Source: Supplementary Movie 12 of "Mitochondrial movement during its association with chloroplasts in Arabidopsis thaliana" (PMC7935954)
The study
The authors use confocal time-lapse imaging of Arabidopsis mesophyll protoplasts and leaf cells to track mitochondria. They measure speed, trajectory and angle changes, and test the roles of the cytoskeleton and of chloroplasts using inhibitors.

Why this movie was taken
It belongs to a test in which the positions of a mitochondrion and a chloroplast are followed together after treatment with 500 µM cytochalasin B, a drug that disrupts filamentous actin. The colours match the paper's protoplasts from plants with RFP-labelled mitochondria, transiently expressing the F-actin marker Lifeact-Citrine: green is Lifeact-Citrine, magenta is mitochondria, blue is chlorophyll autofluorescence (chloroplasts). This colour key and the exact treatment are inferred from the text, as the full legend was not available. It is a single panel; the red marks numbered 1 and 2 appear to be the tracked points of the mitochondrion (1) and the chloroplast (2). The clock runs from 0 to 30 s, with 121 frames about 0.25 s apart. Scale bar 5 µm.

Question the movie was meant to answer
How do the positions of a mitochondrion and a chloroplast, and the distance between them, behave over time when F-actin is disrupted?

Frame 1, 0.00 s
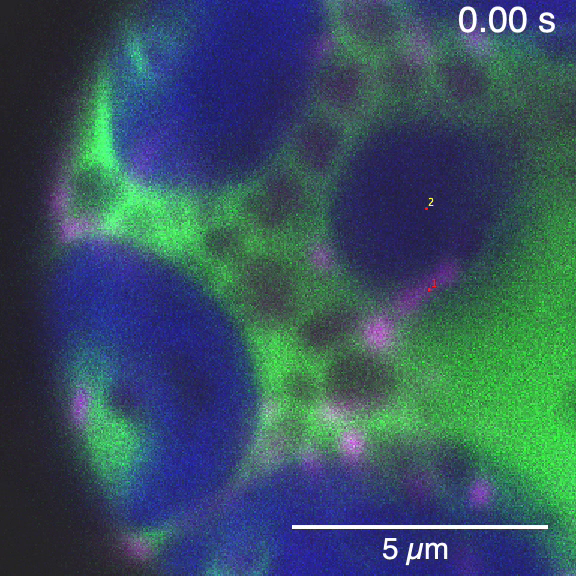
This is the edge of a leaf mesophyll protoplast, where chloroplasts crowd the cytoplasm and mitochondria occupy the narrow spaces between and against them. In untreated plant cells, myosin motors carry mitochondria along actin filaments, while chloroplasts move more slowly and are anchored by actin of their own. Mitochondria also pause beside chloroplasts, which may ease the exchange of photorespiratory metabolites, CO2 and reducing power. Taking F-actin away asks whether a mitochondrion beside a chloroplast then drifts independently or stays with it, which would suggest attachment or confinement.

The actin network already looks dismantled: Lifeact-Citrine fills the cytoplasm as a haze with no clear cables, as expected if the probe is free or bound to actin monomers, although fine filaments could be lost in this noise. The broad, even Lifeact area beside chloroplast 2 may be thick cytoplasm or the nucleus, which such a small probe can enter. Rounded compartments excluding the probe are probably small vacuoles or other unlabelled organelles.

Mitochondrion 1, a rod about 1.5 µm long, lies along the margin of chloroplast 2, with the tracked points about 1.6 µm apart; most other mitochondria appear as dots. Close apposition is visible, but one optical section cannot show a physical tether, and motion cannot yet be judged.

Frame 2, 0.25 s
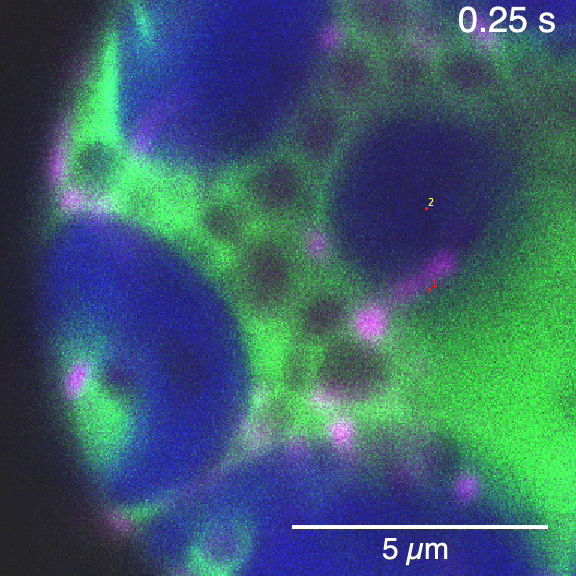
The protoplast itself appears to be turning, carrying its organelles as one body rather than moving them separately. Chloroplasts, mitochondria and probe-excluding compartments share a displacement that fits a clockwise rotation of about 3°. Organelles near the cell edge sweep about 0.5 µm, those around chloroplast 2 only about 0.2 µm, while their neighbour relations hold. Such a coherent pattern argues against myosin transport, which would send individual mitochondria along different paths. Probably the loosely held protoplast is rolling or being nudged. The Lifeact-rimmed body over the lowermost chloroplast also becomes clearer, perhaps through slight tilt, but all three signals brighten together by roughly a fifth, so some of that clarity comes from the imaging.

Mitochondrion 1 remains pressed along the margin of chloroplast 2 as both shift. The numbered marks stay put, so they do not yet report this displacement. Keeping together here is not evidence of tethering, since unattached organelles in the same cytoplasm would also be carried along. Their separation is therefore more informative than either organelle's speed.

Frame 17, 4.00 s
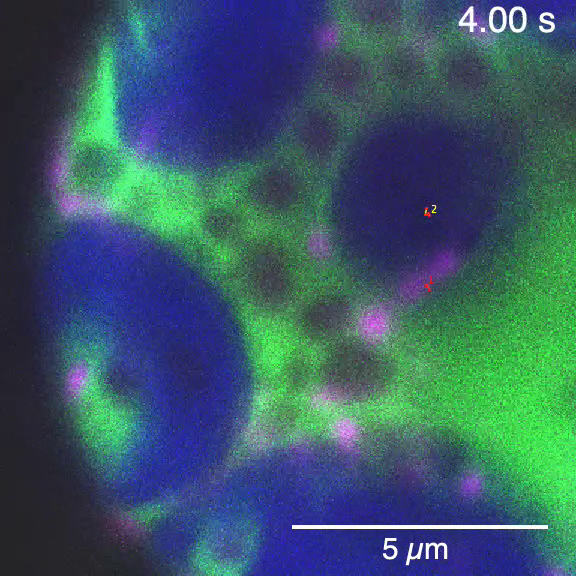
The organelles are now almost stalled, but the cytoplasm around them still rocks slightly as one body. It turns anticlockwise by about 1.3° by 2.25 s, returns to its 0.25 s orientation by about 3 s, then turns back by almost 1°. Edge organelles move with it by only 0.1–0.15 µm, and the net shift over 3.75 s is below 0.1 µm for most mitochondria and compartments, with the same neighbours. Mitochondria driven by actomyosin travel much farther: in Arabidopsis epidermis they average about 0.8 µm per second (PMC13012880). The stall therefore fits loss of myosin transport, although the movie has no untreated control. The large first turn did not continue; probably the loosely held protoplast was settling. Lifeact-Citrine still shows no cables.

Mitochondrion 1 stays along the margin of chloroplast 2, and both tracks remain tiny knots. The marks are redrawn only about once per second, so faster movements escape them. Their points may be about 0.2 µm closer, but that is near the uncertainty of placing them by eye. The rod fades slightly along its whole length, as its neighbours do, so bleaching suffices to explain it. With so little movement anywhere, confinement explains their constant pairing as well as a physical tether would.

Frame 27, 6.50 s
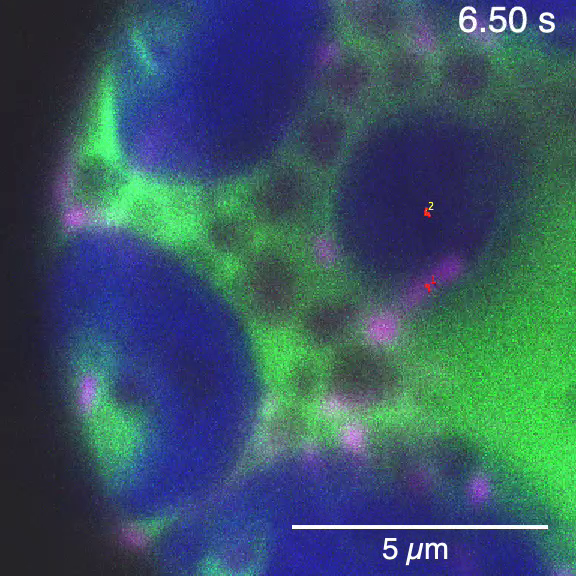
The organelles are carried together again, as the whole protoplast or its outer cytoplasm makes another small turn. Edge chloroplasts and mitochondria move about 0.25 µm, while chloroplast 2 moves only about 0.1 µm. The pattern fits roughly 1.3° of rotation, opposite to the first turn, plus slight drift. It comes in two parts: most of it builds up by about 5.25 s, then the cytoplasm nearly pauses until a smaller step at the end. The protoplast is rocking and creeping, with no mitochondrion making an independent run.

Mitochondrion 1 still lies against chloroplast 2, their tracked points roughly 1.4–1.5 µm apart, essentially unchanged. Shared carriage explains this without requiring a tether.

I should also qualify my claim that Lifeact-Citrine shows no filaments: a short, straight streak over the uppermost chloroplast could be a surviving actin bundle or a thin fold of cytoplasm, and it moves along with that chloroplast.

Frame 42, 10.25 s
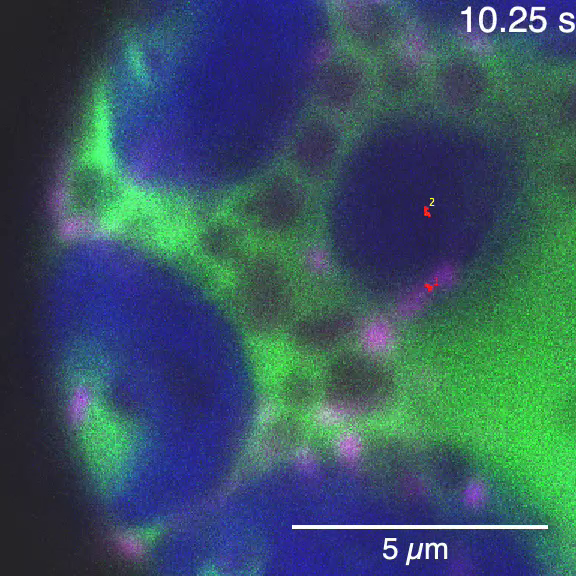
The cytoplasm is shifted once more as a single mass, this time in net more by sliding than turning. Nearly all chloroplasts, mitochondria and probe-excluding compartments end about 0.2 µm away in the same direction. On the way the protoplast rocks: it turns anticlockwise until about 8 s, swings back by more than 1° by 9.25 s, then turns anticlockwise again by about the same amount in the last second. Edge organelles go out, back and out again along the margin by 0.1–0.2 µm. These reversals support passive rocking or nudging of the protoplast. No mitochondrion leaves its neighbours, so directed transport still appears absent.

Mitochondrion 1 and chloroplast 2 share this displacement and stay in contact, with the marks still about 1.5 µm apart. The marks barely follow the step, so their small tracks probably underreport it, whereas the organelles' preserved contact does not depend on them. That stability still fits confinement as well as tethering. The straight Lifeact streak travels with the uppermost chloroplast and persists, making a stable actin remnant or cytoplasmic fold plausible. A compartment between the chloroplasts looks flatter, perhaps from slight jostling or tilt.

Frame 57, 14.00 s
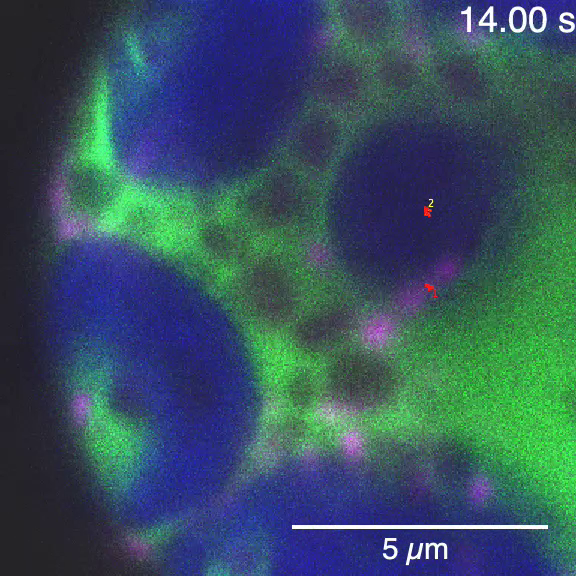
The cytoplasm makes another small turn as one body, and no mitochondrion is transported on its own. The body turns by a little under 1°, anticlockwise again, mostly by about 12 s, and then only wavers. It pivots near the cell edge this time: mitochondria there end almost where they were, while chloroplast 2 and its neighbours shift toward the uppermost chloroplast by somewhat less than 0.1 µm. Together the anticlockwise turns have now undone the large first one, as though the loosely held protoplast were relaxing after a disturbance, though slow creep from another cause would look the same.

One compartment between the chloroplasts looks more elongated, probably deforming or tilting through the focal plane in soft, crowded cytoplasm. Lifeact-Citrine shows no new cables, and the straight streak still travels with its chloroplast.

Mitochondrion 1 keeps its contact with chloroplast 2, their tracked points still about 1.5 µm apart. Without any independent motion to test it, this contact remains compatible with either confinement or tethering.

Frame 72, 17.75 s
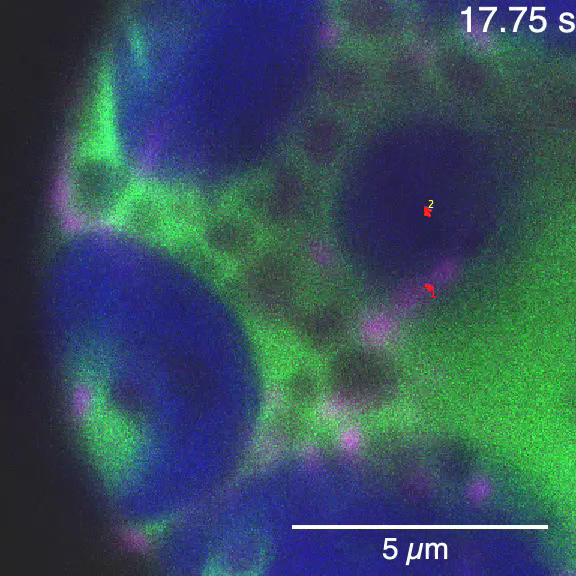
The protoplast or its outer cytoplasm rocks back clockwise by roughly 1°, reversing the preceding turn. Organelles at the cell edge move up along it by about 0.15 µm, those above chloroplast 2 slide slightly inward, and mitochondria near the lowermost chloroplast hardly move. The shift comes by about 16 s, seems to relax partly, then advances again. This reversal favours passive rocking over steady relaxation alone; no mitochondrion makes a myosin-like run.

The probe-excluding compartments are carried along in place. The one beside chloroplast 2 keeps its size, while another between the chloroplasts looks broader and paler, so part of the cytoplasm may be tilting through the focal plane. The straight Lifeact streak persists with its width and contrast unchanged within the noise, which gives no sign that an actin remnant is disassembling.

Mitochondrion 1 still hugs the margin of chloroplast 2, which shifts by just under 0.1 µm. Their tracked points remain about 1.5 µm apart. The pair has now stayed together through turns in both directions, but so have other neighbours, so confinement in a shared cytoplasm remains sufficient.

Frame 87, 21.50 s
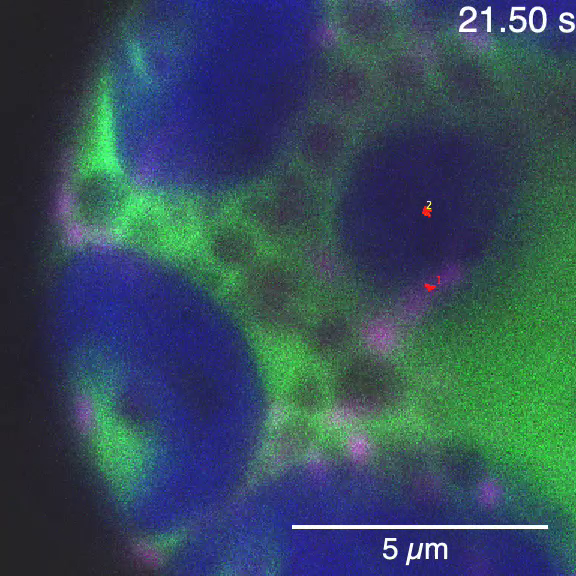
The protoplast or its outer cytoplasm swings back, turning anticlockwise by roughly 1–1.5° and more than undoing the preceding turn. Chloroplasts and mitochondria along the cell edge are carried down it by about 0.25 µm, mitochondria by the lowermost chloroplast slide inward by about 0.2 µm, and chloroplast 2 moves only about 0.1 µm. The turn comes in stages: an early advance to about 19.25 s, a pause, and a further half-degree step near 20.5 s. Together with the reversal, this supports passive rocking; no mitochondrion runs independently.

The straight Lifeact streak stays on its chloroplast, unchanged in width. One compartment between the chloroplasts looks shorter and rounder, probably because a slightly different slice of it is now in focus.

Mitochondrion 1 looks fainter but still lies along chloroplast 2, and both shift about equally. Other mitochondria have dimmed too, most by a third to a half since 0.25 s, so bleaching is the likely main cause. The dot on the other side of chloroplast 2 has dimmed more and is probably also leaving the focal plane. The marks remain about 1.5 µm apart. Nothing here separates tethering from confinement.

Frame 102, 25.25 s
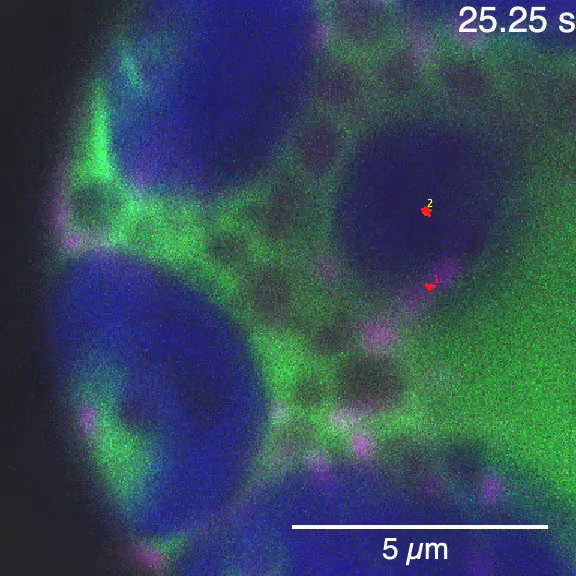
The protoplast, or its outer cytoplasm, turns anticlockwise by another 1.5° or so, continuing the previous swing instead of reversing it. Organelles at the cell edge move down along it by about 0.15 µm, the uppermost chloroplast and its Lifeact streak shift outward, and mitochondria by the lowermost chloroplast edge inward. The body barely turns for the first 2 s, begins to creep from about 23.5 s, and makes well over half of the move in the last 0.75 s. This stop-and-go carriage suits a loosely held cell being nudged better than myosin transport, and no mitochondrion runs independently. Two successive turns the same way suggest irregular rocking, not a regular back-and-forth oscillation.

Mitochondrion 1 stays against chloroplast 2, and both shift by roughly 0.1 µm. The rod's signal is now slightly stronger at its end farther from the neighbouring mitochondrion, probably through slight tilt; sliding along the chloroplast is not evident. The marks remain about 1.5 µm apart, so the separation is steady, but confinement still explains it as well as tethering.

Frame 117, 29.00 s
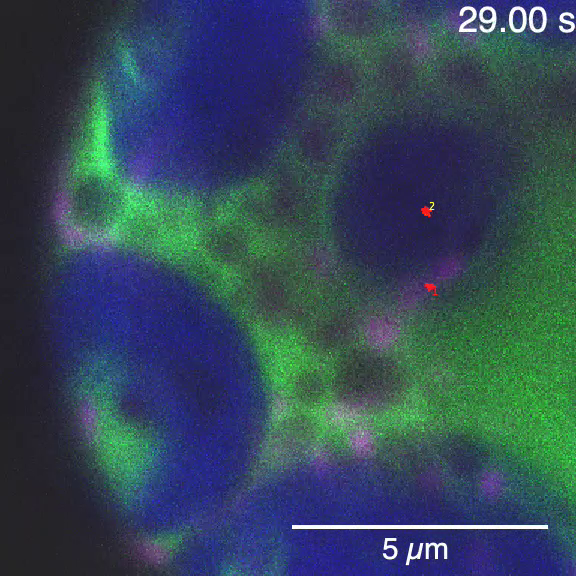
The protoplast's anticlockwise swing reaches its limit and reverses. The cytoplasm turns about 1° further by roughly 26 s, holds there until about 28.25 s, then swings back clockwise by about 1° in the last three-quarters of a second. Edge organelles move down along it by almost 0.1 µm, then back up by about 0.15 µm. Because the two turns nearly cancel, the net change is a slide of about 0.1 µm, mitochondria at the cell edge and beside the lowermost chloroplast both ending slightly nearer the uppermost chloroplast. So quick a reversal again suggests passive nudging of a loosely held cell.

Several compartments between the chloroplasts continue to lose definition, so slight tilt or a shift of focus probably contributes.

Mitochondrion 1 moves with chloroplast 2 and remains along its margin, their marks still about 1.5 µm apart. Over nearly 29 s, then, the pair's separation is almost constant while no mitochondrion makes an independent run. This fits loss of actin-dependent transport, but without an untreated control here, the movie cannot assign the cause; nor can it separate a tether from crowding, since unpaired neighbours also stay together.

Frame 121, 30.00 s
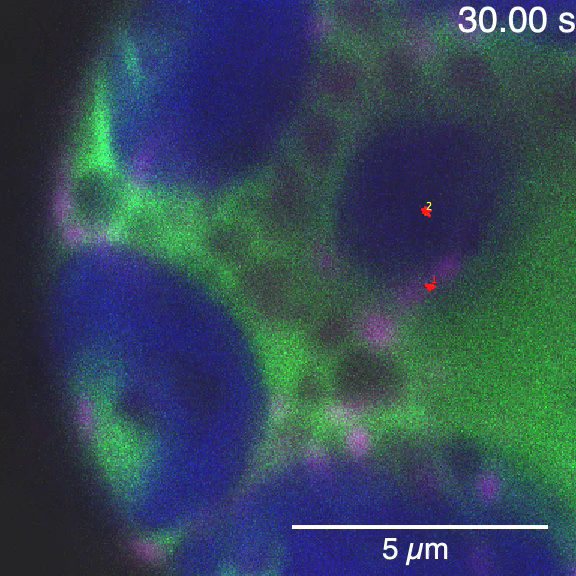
The organelles end the movie jostling in place: over this last second the body turns back clockwise by only about half a degree, most mitochondria shift by less than 0.1 µm, and none leaves its neighbours. The straight Lifeact streak keeps its width and contrast within the noise, and the compartments between the chloroplasts remain poorly defined. Neither points to actin disassembly or organelle remodelling in this interval.

Mitochondrion 1 still lies along chloroplast 2, and the tracked points remain about 1.5 µm apart. Across 30 s, then, their distance stays nearly constant, with both confined to small tracks while the cytoplasm rocks and creeps. Once the shared movement is discounted, the tracked mitochondria wander by only about 0.02–0.06 µm around their places. Loss of actin-myosin transport is the probable reason no mitochondrion runs, consistent with the lack of clear Lifeact cables. The pair's own steadiness says less: in the study's untreated protoplast, some mitochondria lying on chloroplasts also stay there for 30 s while others travel. Whether a physical tether also holds this pair would require pulling it apart or watching it under stronger independent motion.

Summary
In untreated plant cells, myosins carry mitochondria along actin filaments, while chloroplasts are largely anchored. In this protoplast, treated with cytochalasin B according to the inferred legend, that transport appears absent. Lifeact-Citrine forms a haze without clear cables, and no mitochondrion makes an independent run in 30 s. Instead, the cytoplasm moves as one body. It turns clockwise by about 3° at 0.25 s, then creeps anticlockwise with repeated reversals of about 1°. It regains its starting orientation near 12 s, overshoots to about 6° from the 0.25 s position by 26–28 s, then swings back by about 1.5° by the end. Neighbours travel together, so a loosely held protoplast is probably settling, rolling or being nudged; stage movement alone would shift it without turning it. Once this shared motion is discounted, the mitochondria wander by only about 0.02–0.06 µm, as expected of thermal motion in crowded cytoplasm. Mitochondrion 1 stays along the margin of chloroplast 2 throughout. The mitochondria dim by roughly a third to a half or more, probably mainly through bleaching, and some compartments lose definition without recovering, probably as a slow tilt or shift takes them out of focus.

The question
The movie answers the positional question clearly for this pair, but the cause only partly. Mitochondrion 1 and chloroplast 2 stay within small tracks, and their marked points remain about 1.4–1.6 µm apart, near 1.6 µm at 0.00 s and 1.5 µm at 14.00, 25.25 and 30.00 s. This distance runs to the chloroplast's interior; the organelles themselves stay apposed, and their separation, followed directly, varies by only about 0.05 µm (standard deviation). The marks are redrawn only about once per second and follow shared steps poorly, so the tracks may underreport motion, but the visible contact confirms the pairing. Loss of actin-myosin transport is the likely reason for the absence of runs. There is no untreated control here, but in the study's other movies about a fifth of tracked mitochondria in an untreated protoplast cover more than 1 µm within 2 s, against none in a cytochalasin-treated one. Some mitochondria on chloroplasts stay put even in the untreated cell, so this pair's steadiness alone does not show the drug's effect. Confinement and tethering cannot be separated, because unpaired neighbours also stay together.

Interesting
A straight Lifeact streak stays with the uppermost chloroplast from 0 to 30 s without a measurable change in width. It could be a drug-resistant actin bundle or a cytoplasmic fold; I am unsure which. Latrunculin B, or a free fluorescent protein expressed alongside Lifeact, would distinguish them.

The chloroplast at the cell edge bears a Lifeact-filled pocket with a mitochondrion at its outer side throughout. The chloroplast may be cupped around cytoplasm, holding the mitochondrion close for metabolite exchange. Another movie of the study shows a similar pocket with a mitochondrion and a small round compartment in it, so it may be a recurring arrangement. The association is clear, but enclosure is a guess, since overlap in depth would look similar. Z-stacks or electron tomography would show its shape.

Several compartments, about 0.5–1.2 µm across, exclude Lifeact and chlorophyll signal and sit among the chloroplasts and mitochondria. Some could be peroxisomes, which share photorespiration with both organelles and often lie beside them in the light (PMC9802074), or small vacuoles; my confidence is low. Peroxisome and tonoplast markers would identify them, and optical tweezers could test whether they or mitochondrion 1 are attached to chloroplasts.

